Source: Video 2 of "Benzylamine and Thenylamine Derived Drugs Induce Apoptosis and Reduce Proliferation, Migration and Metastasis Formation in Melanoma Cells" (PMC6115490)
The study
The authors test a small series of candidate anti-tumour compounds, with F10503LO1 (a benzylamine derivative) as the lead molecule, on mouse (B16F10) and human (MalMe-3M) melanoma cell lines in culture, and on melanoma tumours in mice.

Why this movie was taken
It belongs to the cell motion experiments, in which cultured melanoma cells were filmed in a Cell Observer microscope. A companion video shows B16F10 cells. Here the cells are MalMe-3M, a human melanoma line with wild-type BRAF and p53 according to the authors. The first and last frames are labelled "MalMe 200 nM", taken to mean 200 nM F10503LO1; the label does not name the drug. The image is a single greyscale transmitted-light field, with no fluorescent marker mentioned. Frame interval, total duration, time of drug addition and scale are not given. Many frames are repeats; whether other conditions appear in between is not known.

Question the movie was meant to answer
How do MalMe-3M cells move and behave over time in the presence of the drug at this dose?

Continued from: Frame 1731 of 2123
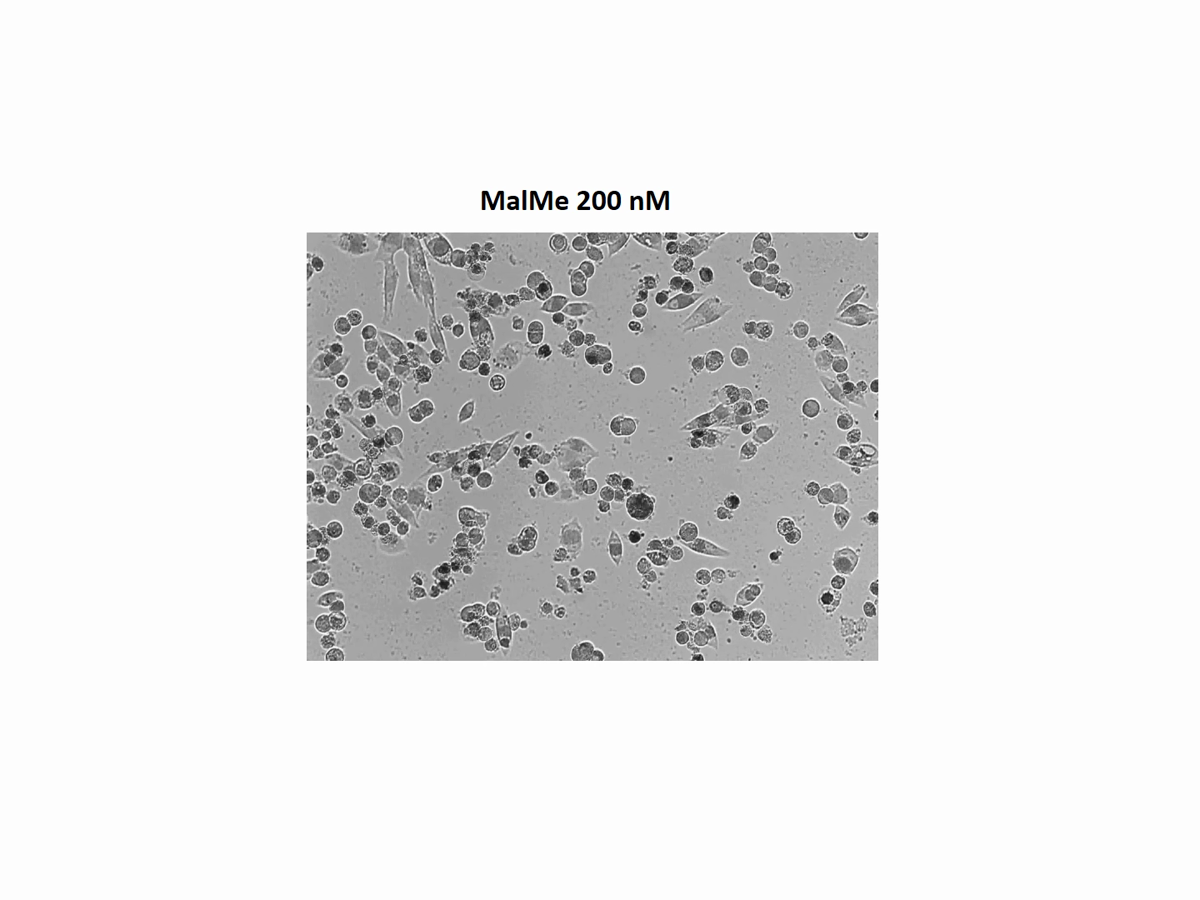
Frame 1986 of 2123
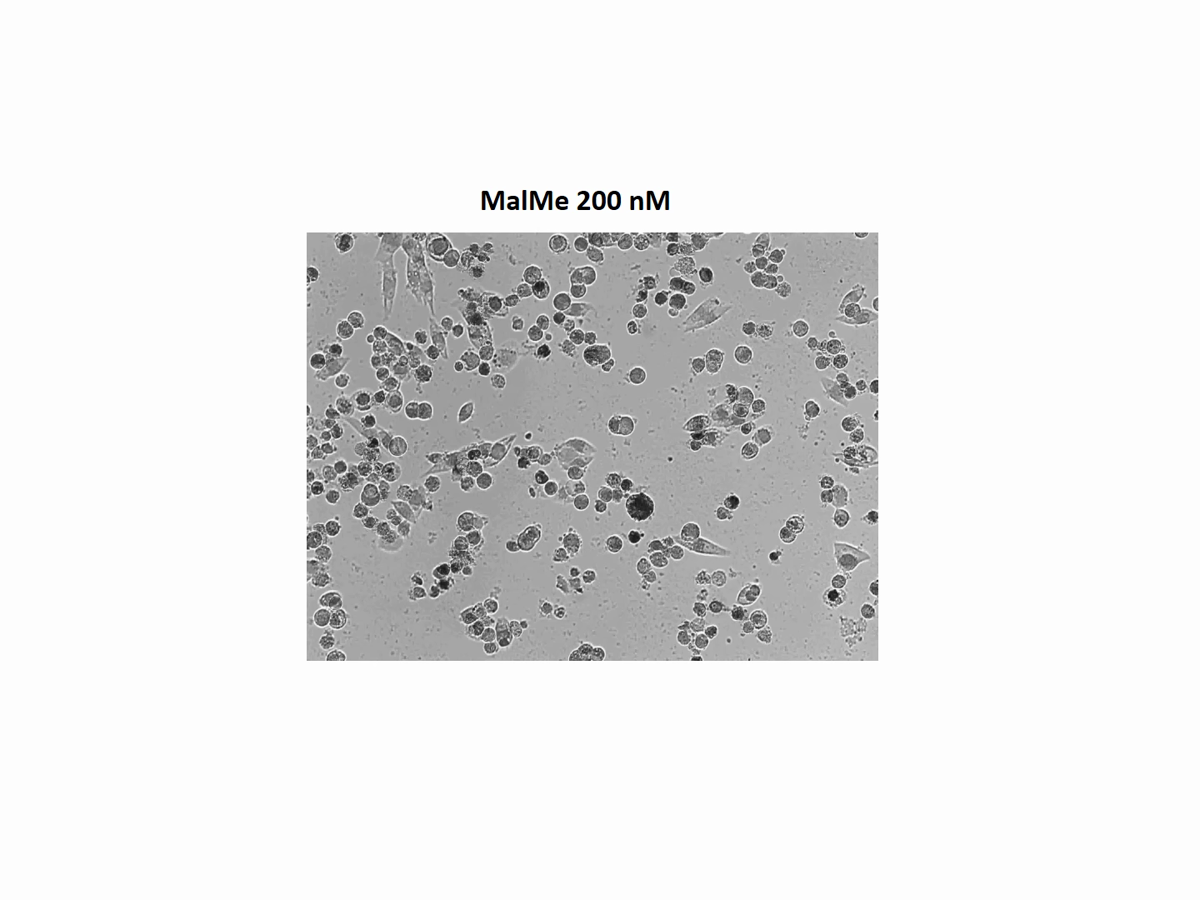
The remaining attached MalMe-3M cells keep losing their grip, and some of the most persistent now let go. Below the collapsed giant cell, a spindle and the flat cell beside it hold their outlines for most of the interval, then both become round late, the flat one coarsely granular. The longest upper-left process also shortens late, while a spindle in the bottom-left cluster rounds earlier. Failing adhesions under continuing actomyosin tension would fit such sudden retraction, though mitotic entry cannot be excluded for smooth balls.

Rounding can also lead to breakdown: a smooth, isolated ball right of the arched group ends smaller, granular and irregular, as expected of apoptotic blebbing. The giant cell stays condensed and knobbly, without dividing, which strengthens the case for death.

Recovery is rare but real: near the lower-right edge a rounded cell respreads into an angular shape, so adhesion machinery still works there. The gap's small spindle stays put and the gap remains empty.

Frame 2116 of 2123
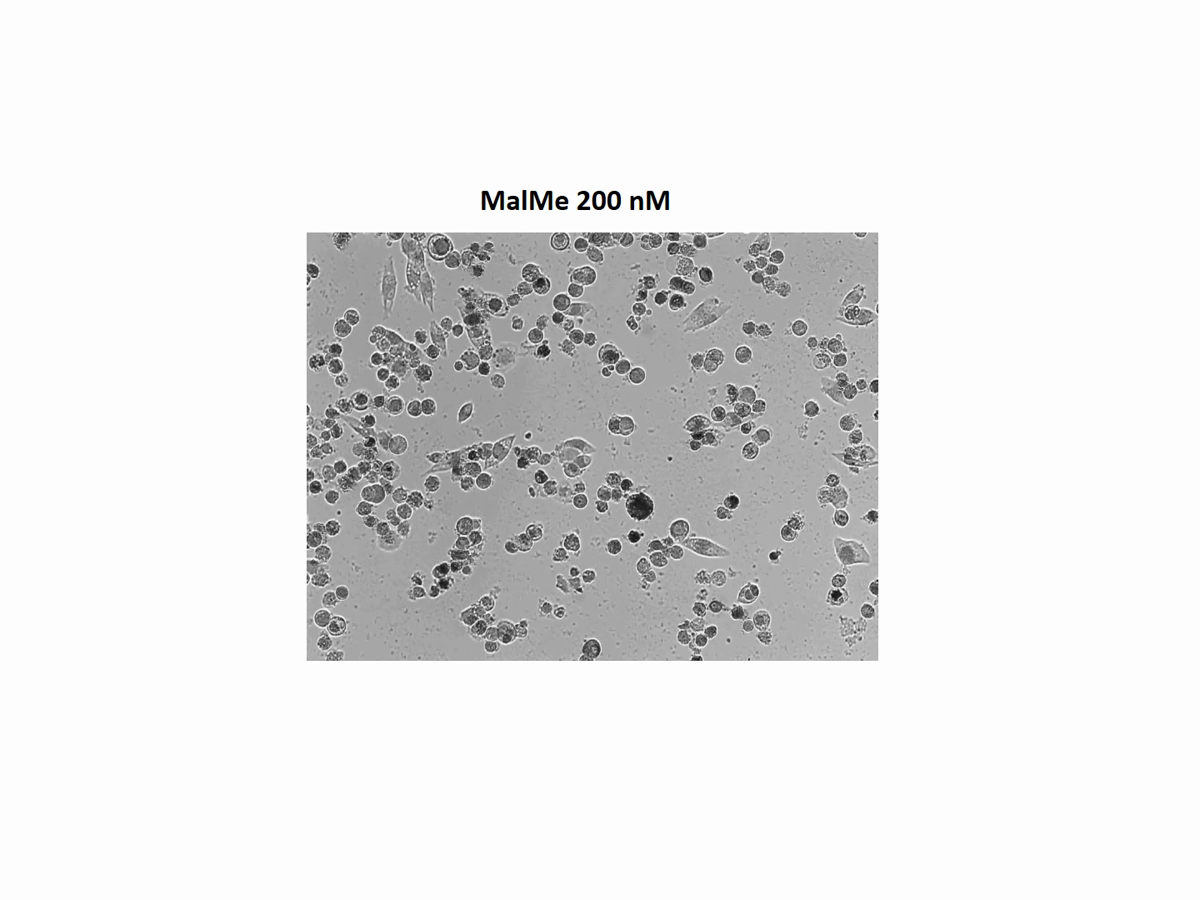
The MalMe-3M culture ends largely rounded and almost without net migration, although adhesion and shape are still actively regulated in some cells. The left upper-left spindle pulls in its upper end and shortens into a separate, double-tapered cell, and a flat cell and a spindle in the left-hand patches give way to balls. This fits continuing adhesion loss under actomyosin tension.

The bottom-edge cluster tumbles late and slides partly out of view, leaving one round body in full sight with another cut off below it. Its loose movement shows poor attachment and says nothing further about whether its division finished. The doublet below the gap still has two bodies with a clear boundary.

Two cells still hold: the respread cell near the lower-right edge stays flat and angular, and a spindle below the giant cell keeps its taper and looks broader as the ball beside it shifts away. The giant cell stays condensed, probably dead, and the gap's spindle stays put while shrinking slightly. Suppressed crawling with rounding and death fits a drug effect, but without an untreated control the movie cannot prove it.

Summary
MalMe-3M cells hold their shape by balancing integrin adhesion and actin-driven spreading against actomyosin tension. With no frame interval given, times are frame numbers. At frame 1 most cells are spread, with a round minority. Division continues early: several rounded cells cleave between about frames 70 and 450, and some daughters respread. Cells become smaller and more compact, yet they cover about as much substrate near frame 390 as at the start. Between frames 466 and 686 several round cells respread while others collapse, so rounding is reversible for some.

From about frame 700 to 1200 cells change shape without travelling far, and one large ball breaks into blebs. The largest spread cell thickens from about frame 700, then lets go near frame 1253 and is a dark, granular ball to the end, probably dead. By frame 1731 round cells dominate, and by frame 2116 few spread cells remain. Loss of adhesion, with death in some cells, is the likeliest process; mitotic arrest could contribute.

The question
The movie answers this partly. In the presumed 200 nM drug, MalMe-3M cells progressively round up, and net migration is small: the central gap stays largely open throughout. They also quieten. The mismatch between images five distinct images apart falls about fivefold, from 0.43 at the start to 0.08 near the end (one minus image correlation), although single cells still retract or respread. Frames 1, 466, 1731 and 2116 show the shift best.

The movie does not show that the drug causes this. It has no untreated control or known addition time, and some cells were already round at the start. The companion film of mouse B16F10 cells offers an indirect comparison: vehicle-treated cells stay spread and keep relocating, whereas cells at 500 nM F10503LO1 round up and fall almost still. That fits a drug effect here, but in another line and at other doses. Missing scale and frame interval prevent speed measurements, and rounding or death could itself explain the lack of crawling.

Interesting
1. Some cells stay polarised without crawling. The small spindle left of the gap was a round cell until about frame 500, then tapered. From frame 1201 to the end it shifts by only about a tenth of its length, while its area shrinks by about a fifth. Its adhesions may fail to turn over, or its front may lack productive protrusion. I am confident it stays put, not why. Live paxillin and actin reporters, with untreated cells, would test this.

2. Cells leave the round state by different routes. The ball below the gap divides near frame 340 into daughters that stay joined, but with two bodies, to the end. A very large cell at the right edge rounds near frame 440 and respreads undivided by about frame 690. A ball in the left-hand patch instead blebs and shrinks near frame 915. Under antimitotic drugs, arrested cells may die in mitosis or slip out without cytokinesis (PMC6274067); whether these cells were in mitosis is a guess. Histone and membrane reporters would tell.

3. Adhesion can be lost and regained by one cell. That right-edge cell contracts again after about frame 1400 and respreads once more by frame 1986, while the central giant collapses for good. Ploidy, cell-cycle stage or adhesion strength might set the difference. The divergence is clear, its cause a guess. A FUCCI reporter, a caspase-3/7 dye and DNA-content measurement, tracked per cell with controls, would test it.

